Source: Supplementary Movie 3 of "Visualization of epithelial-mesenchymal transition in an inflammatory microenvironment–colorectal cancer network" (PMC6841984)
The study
The authors build a fluorescent reporter meant to follow epithelial-mesenchymal transition (EMT) in living human colorectal cancer cells, and use it to test inflammatory cytokines, growth factors and macrophages.

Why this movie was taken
It is one of a set of time-lapse films of reporter cells with or without a cytokine. Here HCT116-VRV3 cells, a human colorectal cancer line stably carrying the reporter, are treated with IL-1β (1 ng/ml in the methods) and filmed for 48 h on a confocal laser scanning microscope (FV10i). Untreated cells are in a separate movie. Red is red fluorescent protein (RFP) driven by the promoter of the mesenchymal gene vimentin (VIM) and carrying the VIM 3′-UTR; grey appears to be a transmitted-light image of the same cells. Single panel, 48 frames, so roughly 1 h per frame (inferred, not stated). No scale is given for the movie.

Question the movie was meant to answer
Over 48 h with IL-1β, do reporter signal, cell shape and cell-cell contacts change or stay the same, and if they change, when and in which cells?

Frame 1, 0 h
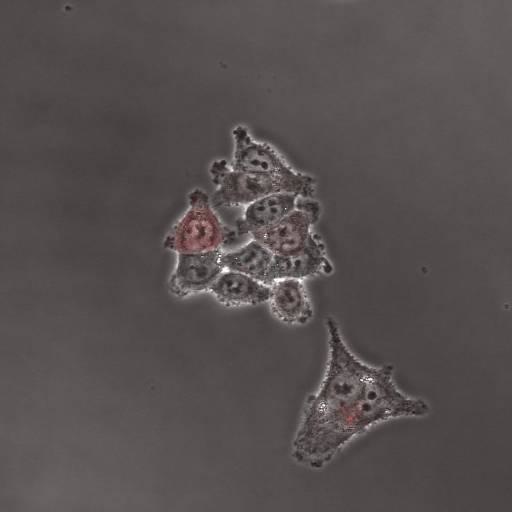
HCT116 cells are colorectal cancer cells that keep much of their epithelial character, normally growing as islands held together by E-cadherin junctions. In EMT, such cells loosen these contacts, spread, become motile and raise vimentin, an intermediate filament protein. Here RFP stands in for VIM regulation: the promoter reports transcription, while the 3′-UTR exposes the message to controls such as microRNAs. IL-1β is known to act through its receptor and MyD88 to activate NF-κB. In HCT-116 cells, seven days of IL-1β lowered E-cadherin, raised the EMT factor Zeb1 and gave spindle shapes (PMC3532073). RFP must be made and mature, and it decays slowly, so it will lag behind these events.

At the start, about ten cells form a compact island, with broad contacts and small gaps, while short, knobby protrusions mark its free edges. VIM reporter activity is already uneven: one edge cell is the most positive, an interior neighbour is moderate, a few are faint and the rest are near background. The positive edge cell still adheres to a neighbour, so reporter expression alone does not mean detachment. Apart from the island lies a large, spread, angular cell, apparently with two nuclei; its RFP sits in a patch beside them, possibly in lysosomes or aggregates. The separate untreated island is closer to background at its first frame, so this variation may be ordinary heterogeneity or an early response. Later changes must be judged cell by cell.

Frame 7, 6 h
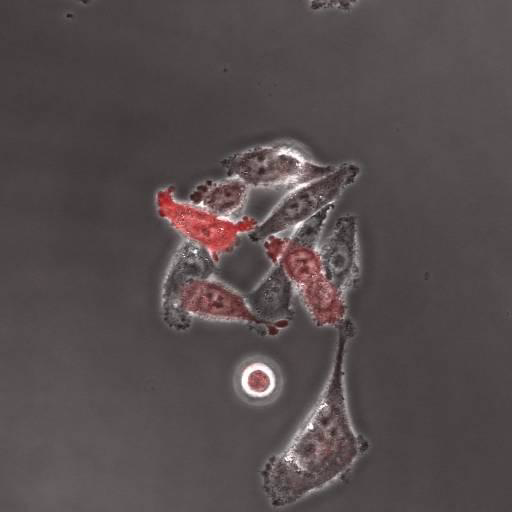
The island is loosening while VIM-reporter output rises in selected cells. Neighbours lengthen and keep contact mainly through their ends, opening a central gap, so junctions are being remodelled rather than lost wholesale. The strongest RFP cell brightens hour by hour, about 3.5-fold in 6 h, and a lower edge cell goes from near background to clearly positive, while others stay dark. In the separate untreated movie the island stays compact and near background over the same hours, so this fits IL-1β raising VIM transcription or mRNA stability. The rise is already under way within the first hour, quick for new, maturing RFP, so output probably began before filming.

Proliferation continues: the moderate interior cell is lost in out-of-focus, probably rounded material at 2 h, and two RFP-positive cells lie there by 4 h, probably daughters that inherited its RFP. A faint upper cell rounds at 3 h and probably divides: one small faint cell spreads below its neighbour by 4 h, and a second body stays out of focus on top of that neighbour. The lowest cell brightens, separates by 5 h and is round at 6 h, probably in mitosis, though death is possible. The large cell retracts its side process and extends a thin one to the island, polarising as its RFP patch becomes more diffuse.

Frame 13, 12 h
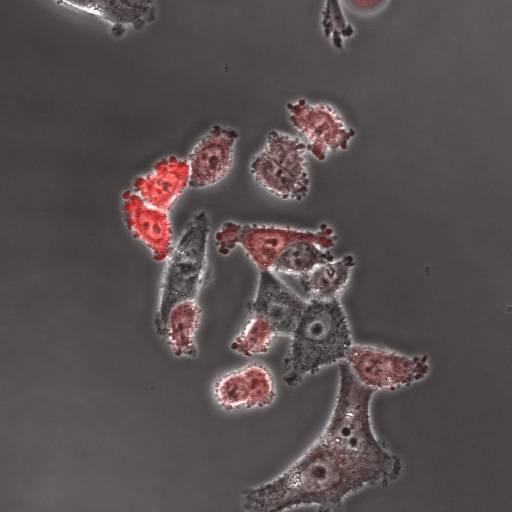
The island is breaking into small groups, and cell division drives much of this. The strongest VIM-reporter cell stretches until 8 h, rounds at 9 h, abandoning its far contact, and by 10 h has divided into two bright daughters that re-spread side by side. The lower edge cell rounds at 8 h and leaves two separated RFP-positive daughters, while the detached round cell divides by 9 h, confirming mitosis over death. A faint upper cell also rounds at 8 h, and two small, faint cells near the centre are probably its daughters. The long top cell rounds at 10 h and gives a faint pair that stays together.

Daughters inherit RFP, so positive cells multiply without new promoter activation. However, the two products of the 3 h upper division, now lying either side of the long top cell and then of its daughters, both nearly double in RFP between 8 and 12 h, suggesting added VIM-driven output, while several spread cells stay dark. The two earlier sisters part by 7 h, one crawling to the large cell, whose process thickens. Neighbours leave the gaps open, whereas the untreated island stays whole at this stage, consistent with weakened adhesion or greater motility under IL-1β; mitotic rounding may contribute. Complete EMT is not shown, since many cells still touch and are compact.

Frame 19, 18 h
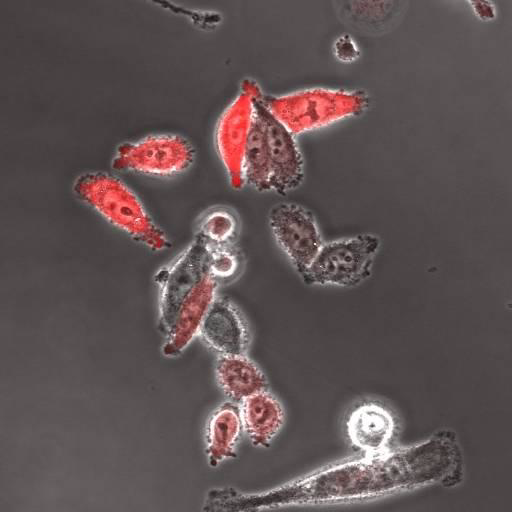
VIM-reporter output now clearly rises in cells that do not divide, which inherited RFP cannot explain. The moderate upper cell brightens hour by hour, about fourfold from 12 to 18 h, and becomes an intense spindle. Its partner farther along, probably its sister from the 3 h division, rises 2.5-fold, most steeply late in the interval and even while spread at 17 h, so thickening alone is unlikely. Both flank a faint pair, sisters from another mother, that changes little. Cells sharing the same medium thus respond differently while sisters respond alike, which suggests that an inherited signalling or chromatin state sets the response. Untreated cells stay near background over these hours, which supports an effect of IL-1β.

Cells also elongate and exchange partners. The bright sisters part at 17 h, and the large cell withdraws its process by 16 h to become a long spindle. Yet the upper cells join by 15 h and three lower positive cells clump before loosening, so adhesion persists.

Between 17 and 18 h the central positive cell gives two small round bodies, probably daughters. A reporter-dark cell apparently rounds too; its positive neighbour's fate after 16 h is unclear.

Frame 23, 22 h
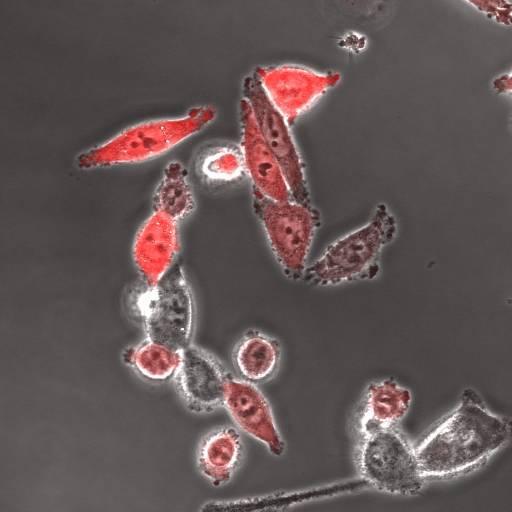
More cells now raise VIM-driven RFP without dividing, including late responders. In the faint pair, one sister doubles between 18 and 22 h and is clearly positive from 20 h, while the other rises about half as much, so even sisters can diverge. The cell below them brightens about fourfold by 22 h while staying spread, and the isolated cell beside it starts to lift off background. Differing delays in signalling or promoter opening probably explain this, rather than fixed responder and non-responder classes. Several dark cells remain dark, but so do nearly all cells in the untreated movie at this time.

High reporter output does not stop the cell cycle: the intense upper spindle rounds at 19 h and has two RFP-positive daughters by 21 h; their unequal signal at 20 h was probably focus. Contacts stay dynamic. The earlier bright sisters meet at 19 h, then one stretches away as a spindle while the other joins the chain, beside a re-spread cell, probably a central daughter.

At the large cell, a dark cell spreads and a knobby positive cell appears by 21 h, possibly the missing neighbour. The large cell shifts outward, apparently trailing a long, thin tail.

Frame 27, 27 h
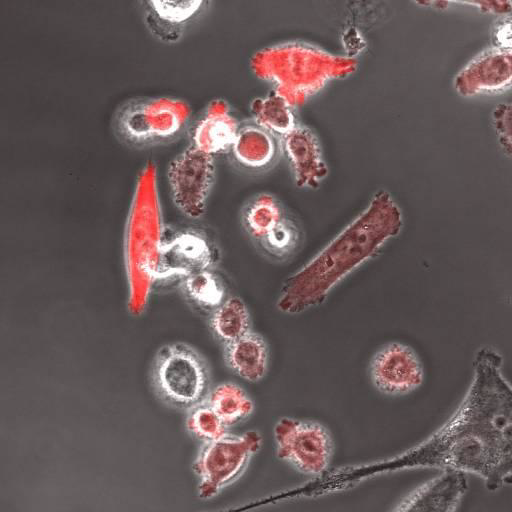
A wave of mitoses now dominates, crossing the whole range of VIM-reporter activity, so high output still does not mark cell-cycle exit. The paired neighbours and the cell below them enter division one after another: the faint partner is round at 25 h and gives two daughters by 26 h, the cell below rounds at 26 h and apparently divides by 27 h, and the brighter partner is round now. The intense upper spindle yields two RFP-positive daughters by 26 h, and the knobby cell beside the large cell has split by 23 h. A dark lower cell is also round from 26 h.

The many small, knobby cells are therefore partly post-mitotic, and rounding can change apparent brightness. Before they round, however, the brighter partner and the cell below keep gaining RFP while spread. The isolated faint cell more than doubles by 26 h as it stretches, without dividing; its dip at 27 h accompanies softer focus. It remains far dimmer than the intense spindles, so shape and VIM-driven output are only loosely matched. The bright chain cell becomes a long spindle and leaves its faint upper neighbour. The reporter-dark large cell is now continuous with the long tail, supporting its origin.

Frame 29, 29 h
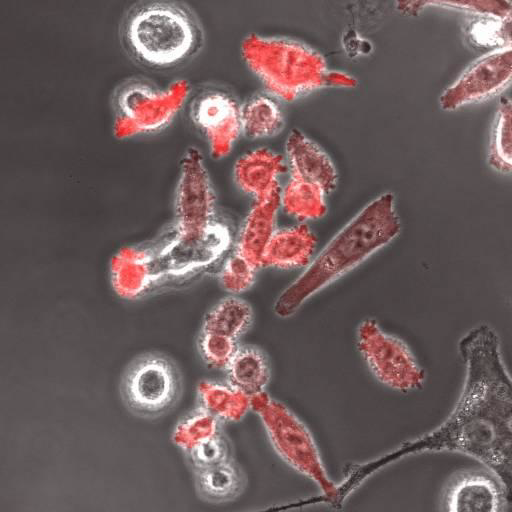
The mitotic wave is passing into re-spreading, and high VIM-reporter output still does not hold cells out of division. The intense chain spindle rounds and splits within an hour, leaving two bodies by 28 h. Only one shines strongly; the other is out of the confocal plane, so unequal RFP inheritance cannot be inferred. The round, brighter partner also divides by 28 h, and the daughters below it flatten. By 29 h four positive cells, probably these two sister pairs, form a loose, touching cluster, so adhesion returns even in cells with raised VIM-driven output. A lower positive cell rounds at 28 h and apparently divides by 29 h.

Elsewhere, cells elongate without dividing: a knobby positive cell becomes a spindle bridging the chain and the large cell's tail, and the isolated faint cell narrows at one end, probably polarising, with little RFP gain. The dark spindle beside the large cell probably rounds, while another dark cell stays round; whether that one is mitotic or dying is unclear.

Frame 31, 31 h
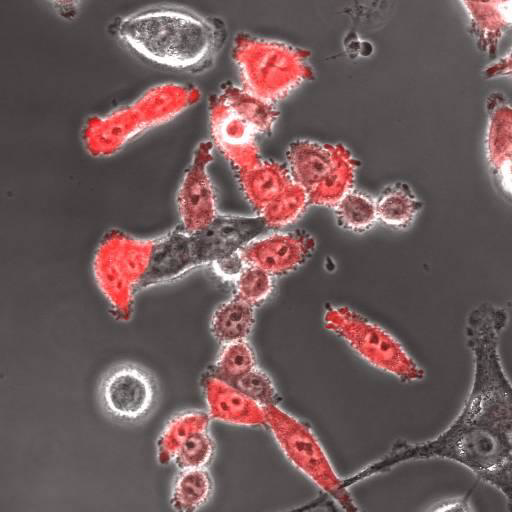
VIM-reporter output keeps rising in cells that stay stretched, while others finish dividing. The isolated positive cell lengthens into a spindle and brightens at each step, as does the spindle crossing the large cell's tail. Other flat cells also step up between 29 and 30 h as focus sharpens, so part of that jump is optical. Neither spindle divides or rounds, and both still gain from 30 to 31 h, so continued RFP production fits better than inheritance or thickening.

The isolated faint cell, fully elongated at 29 h, is in cytokinesis by 30 h and leaves two faint, knobby daughters touching the upper cluster. Its spindle shape was therefore neither a stable mesenchymal state nor tied to high VIM output. The lower round pair flattens into two positive daughters; their apparent RFP gain is probably a return to the confocal plane.

Adhesion also recovers: the bright cell above the cluster joins it. The central dark cell that rounded around 25–26 h has probably divided, since two dark cells now flatten there, and a strong cell spreads along them with a sharp RFP boundary, showing cell-specific expression. The uppermost round dark cell re-spreads without visibly dividing, arguing against death, while the lower one stays round.

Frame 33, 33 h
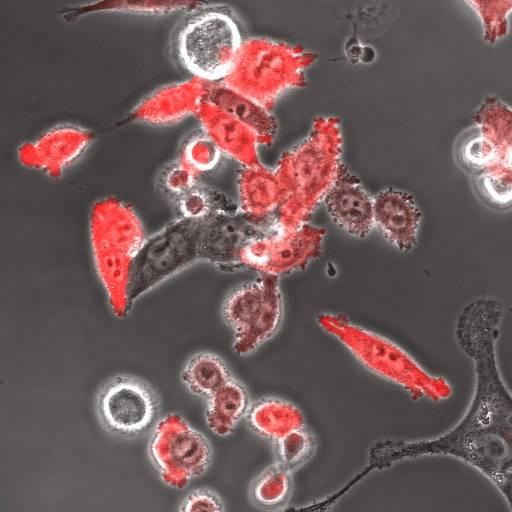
Positive cells are leaving the spindle state as readily as they enter it, so elongation here remains reversible. The spindle crossing the large cell's tail stays stretched to 32 h, but by 33 h it and its bright neighbour are replaced by two compact, strongly positive bodies with a dimmer one between them. At least one of the two has probably divided. My 31 h example of a persistently stretched cell therefore no longer holds; only the isolated spindle keeps lengthening and stays bright.

The moderate spindle on the dark cells rounds at 32 h and leaves two small positive daughters by 33 h. The bright upper spindle, with two nuclei, instead splits without rounding: two cells pull apart on a thin thread while one joins the cluster. They were probably unseparated sisters, so this is migration or late abscission, not new mitosis.

The chain breaks as the central cluster flattens together. The upper dark cell rounds again, while the lower one remains round far longer than its dividing neighbours, making arrest or death more likely.

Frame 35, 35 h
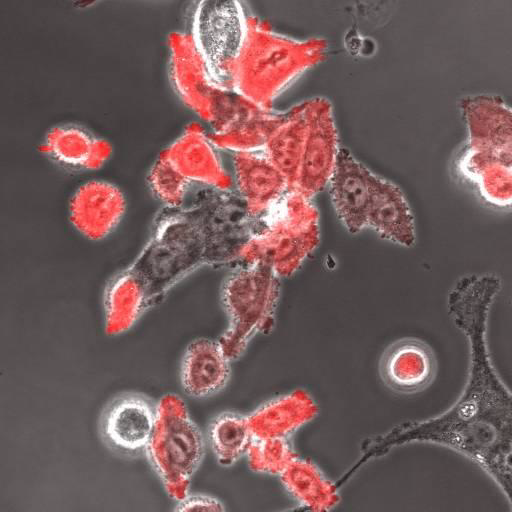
Most recent daughters are now settling and choosing partners, and the last persistent spindle also gives up its shape. The isolated, strongly VIM-reporter-positive spindle stretches as far as the large cell at 34 h, then is a detached sphere at 35 h, most likely entering mitosis. So even this cell's elongation was an interphase shape and not a stable mesenchymal state.

The bright cell along the dark spindle narrows at a waist at 34 h and becomes two cells by 35 h without rounding first; its two nuclei again suggest sisters completing a late separation. The upper sisters lose their thread as the outer one contracts.

Beside the large cell's tail, the dim middle body brightens as it flattens with its neighbours, so its earlier dimness was probably focus. The two small lower daughters part and join different neighbours. The two faint daughters beside the cluster flatten together with little RFP gain, showing that adhesion and low output persist. The lower dark cell stays round.

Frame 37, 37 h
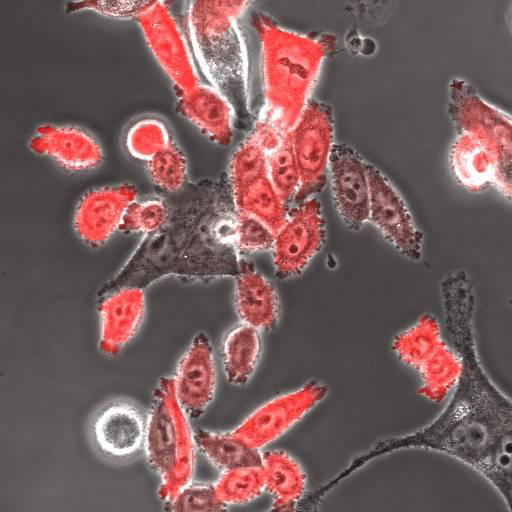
Division and re-spreading still alternate in strongly VIM-reporter-positive cells. The detached sphere has two bright daughters by 37 h, confirming mitosis; they remain joined and spread against the large cell. The strong cell left of the central cluster lengthens to touch it at 36 h, then rounds at 37 h, probably entering mitosis, so that elongation too was brief.

The upper group separates as its bright left cell stretches outward and its moderate neighbour leaves the cluster with it. The very large, reporter-dark cell beside them, round at 33 h, now has a long, tapered shape, so marked elongation needs little VIM-driven output. The two dark cells beside the cluster instead flatten into a broad sheet whose RFP only begins to lift off background, while the large cell stays at background. The cluster and the faint pair keep tight boundaries. Spreading, adhesion and reporter activity thus remain separable. A small positive cell emerges beside the dark pair; its apparent gain is probably focus. The lower dark sphere persists.

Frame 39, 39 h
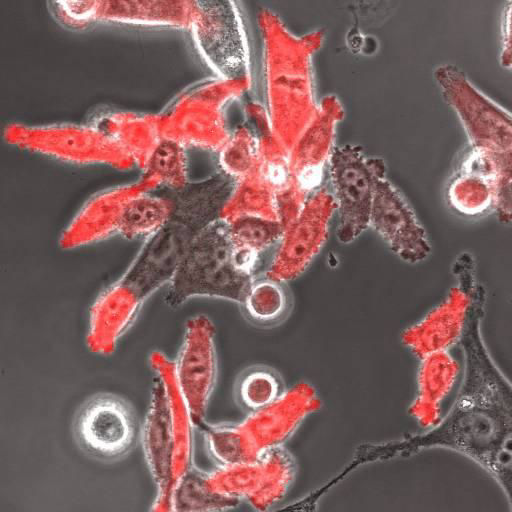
Strongly VIM-reporter-positive cells now reconnect as they spread, so high output still does not commit them to living apart. The round cell left of the cluster probably divides by 38 h, leaving two smaller rounded bodies. By 39 h flattened positive cells lie there, joined to the left-hand cell, which has stretched outward. The bright upper spindle shortens at 38 h, then bends to meet them, probably by detaching one end and forming new contacts. Its moderate neighbour can no longer be followed separately.

Below the cluster, one of the two adjoining positive cells rounds at 38 h, and its partner, briefly stretched, rounds at 39 h. Both are probably entering mitosis, though neither has split.

Elsewhere contacts loosen: the bright daughters at the large cell lengthen and keep only a narrow junction, and the faint pair parts at one end. The dark sheet's RFP creeps up but remains far below its bright neighbours, so contact does not equalise output, again suggesting cell-intrinsic control with a slow or late response. The lower dark sphere persists.

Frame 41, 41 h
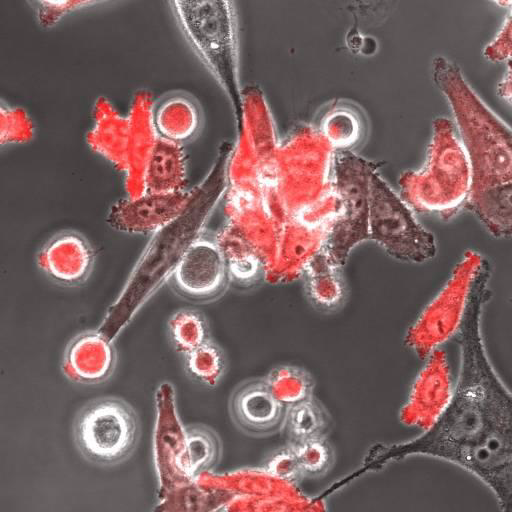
A new burst of mitotic entry cuts across VIM-reporter levels and breaks contacts again. The dark sheet splits. One cell pulls in its corners and is a large sphere by 41 h, probably entering mitosis, and the other stretches into a long spindle. The sphere stays faint, so rounding alone does not create strong RFP, and the spindle again elongates with little VIM output.

The bright cell left of the sheet contracts at 40 h and becomes a detached sphere, and the bright cell at the spindle's tip rounds by 41 h. The moderate cell below is round at 40 h and divided at 41 h; the round cell under the cluster apparently splits by 40 h. Some of the crowded small bodies lower down may be dying, and their lineage is unclear.

The reconnected chain lasts only briefly: the outer cell crawls away, and the bridging spindle apparently rounds. Meanwhile the cluster compacts and the faint pair flattens back along a tight boundary, so adhesion is lost locally, not globally. The lower dark sphere persists.

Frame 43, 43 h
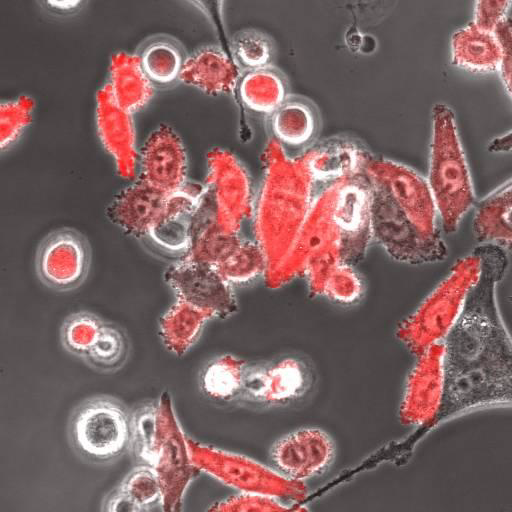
The mitotic burst now opens the central cluster from within, while low VIM-reporter output passes unchanged through division. The large faint sphere has two flattened, still-faint daughters by 42 h, confirming mitosis without a reporter gain. The long faint spindle holds until 42 h, then appears to collapse into a round cell by 43 h, probably entering mitosis too. At its former tip, the bright sphere becomes a small pair by 43 h; the dim partner is probably an out-of-plane daughter.

Two spindles, one bright and one moderate, still stand on the cluster at 42 h. By 43 h two spheres of similar brightness sit above it and a gap splits the group, so rounding probably pulled out shared contacts. The remaining bright cells keep a tight boundary, and a moderate cell joins the faint pair, so adhesion persists locally.

The detached sphere left of the cluster has not divided after about three hours, suggesting slowed mitosis. The lower dark sphere persists, and two highly refractile positive bodies nearby may be dying or lifted.

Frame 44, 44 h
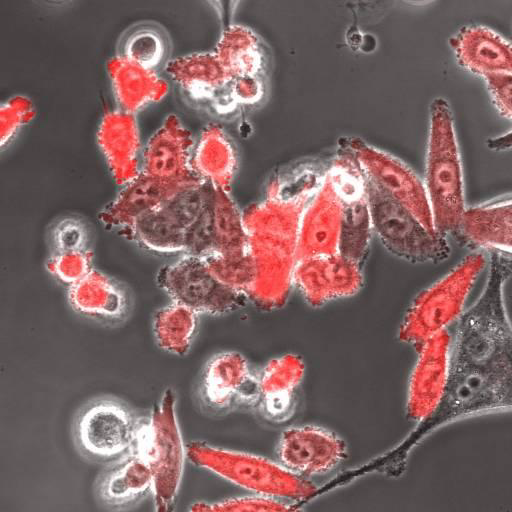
The faint and positive daughters of the last burst are mostly re-spreading, and adhesion returns while VIM-reporter levels stay cell-specific. The long faint spindle that had rounded by 43 h is replaced by two flattened, faint cells beside a moderate neighbour, probably daughters that passed through mitosis with hardly any reporter gain. Under the cluster, a small round positive cell also flattens, apparently with a sister. The two refractile bodies lower down now look like knobby, positive cells, which weakens my suggestion that they were dying.

The detached sphere is gone. Four small bodies, two of them positive, now lie where it and the nearby pair were, so it has probably divided late, though some may be fragments.

Other contacts loosen: the bright cell between the halves of the cluster pulls away and rounds, perhaps for mitosis, and the two bright outer cells shorten apart, one leaving thin retraction fibres. The two upper spheres merge into a clump whose lineage is unclear. The lower dark sphere persists.

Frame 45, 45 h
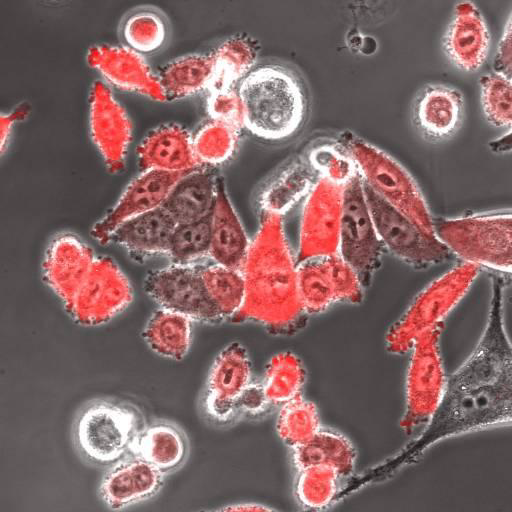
Adhesion and rounding again happen side by side. The faint cells of the central cluster flatten into a close-packed sheet with sharp borders to positive neighbours. Their RFP is no longer at background: it has climbed slowly through rounding, division and spreading, to several times its 35 h level, while the large cell stays dark. This line therefore looks like a late, weak responder rather than a non-responder. The small bodies left of the cluster have flattened into joined, strongly positive cells, which supports late division of the slow sphere and argues against fragments.

The bright cell above the cluster pulls in its last tail and becomes a sphere, as expected for mitotic entry. The moderate spindle at the chain contracts to its outer end, breaking its contact, and two lower spindles, one moderate and one bright, also appear to round up. None has clearly divided. The two bright outer cells do the opposite, re-elongating within an hour.

A very large, reporter-dark sphere now lies by the upper clump, where a thin dark process had been anchored. It is most likely the giant dark cell that was round at 29 and 33 h and left the field at 42 h, now retracted along its own process. The lower dark sphere persists.

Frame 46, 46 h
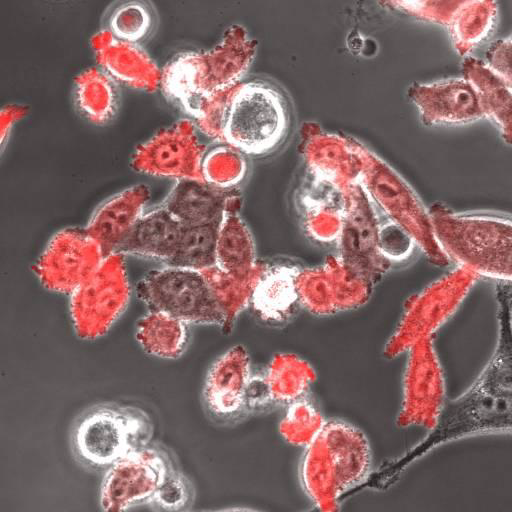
Rounding breaks the central cluster further, this time in two of its strongest VIM-reporter cells. The flask-shaped cell collapses within the hour into a ragged, refractile body with almost no RFP in focus. It may have lifted out of the confocal plane as it entered mitosis, but its blebbed edge also fits death with loss of RFP, so this is not reporter shut-off. Its tall bright neighbour shrinks to a small sphere beside refractile material, with mitosis or death again possible. One of the faint pair also rounds, still faint.

Adhesion is rebuilt nearby: the bright pair left of the sheet flattens onto a moderate neighbour, which has pulled away from the positive cell above, while the faint sheet stays joined and low in RFP. An upper moderate round cell re-spreads onto a neighbour without visible division, so rounding alone need not mean mitosis. The bright sphere above the sheet, the giant dark sphere and the lower dark sphere remain round.

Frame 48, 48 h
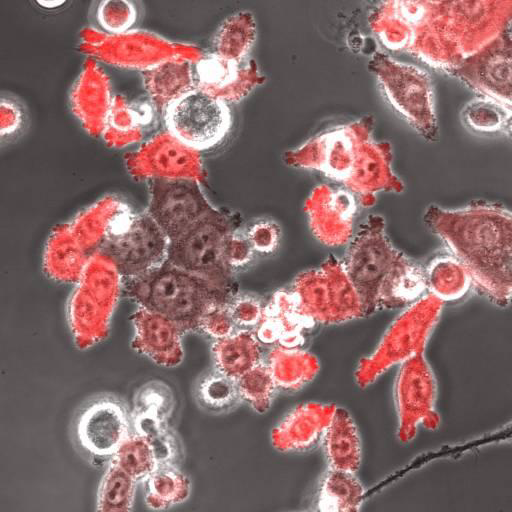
One cell is now dying in a form typical of apoptosis, while its neighbours divide. The collapsed flask-shaped cell bulges into a ring of refractile blebs at 47 h and breaks into separate, RFP-containing bodies by 48 h. Its earlier RFP loss was therefore mostly focus. Both moderately VIM-reporter-positive cells at the sheet's edge divide: one rounds at 47 h and leaves two small bodies, and the other goes from spindle to two within an hour. The tall bright neighbour that had rounded is a pair by 47 h, probably daughters. The long spindle also rounds at one end.

The faint cells close their gap into a broad, continuous sheet with no further RFP gain, whereas a bright upper cell stretches out. The large dark cell crawls out of the field, leaving its tail, so motility does not require reporter output either. The giant and lower dark spheres persist.

Over 48 h, VIM-reporter activity rises in most lines, but shapes and contacts keep reversing. By the end about half of the cell area is clearly positive, against about 2% in the untreated movie, whose island grows as one joined, mostly dark sheet. That contrast fits an IL-1β effect, one field against one field, and a partial, uneven plasticity rather than complete EMT.

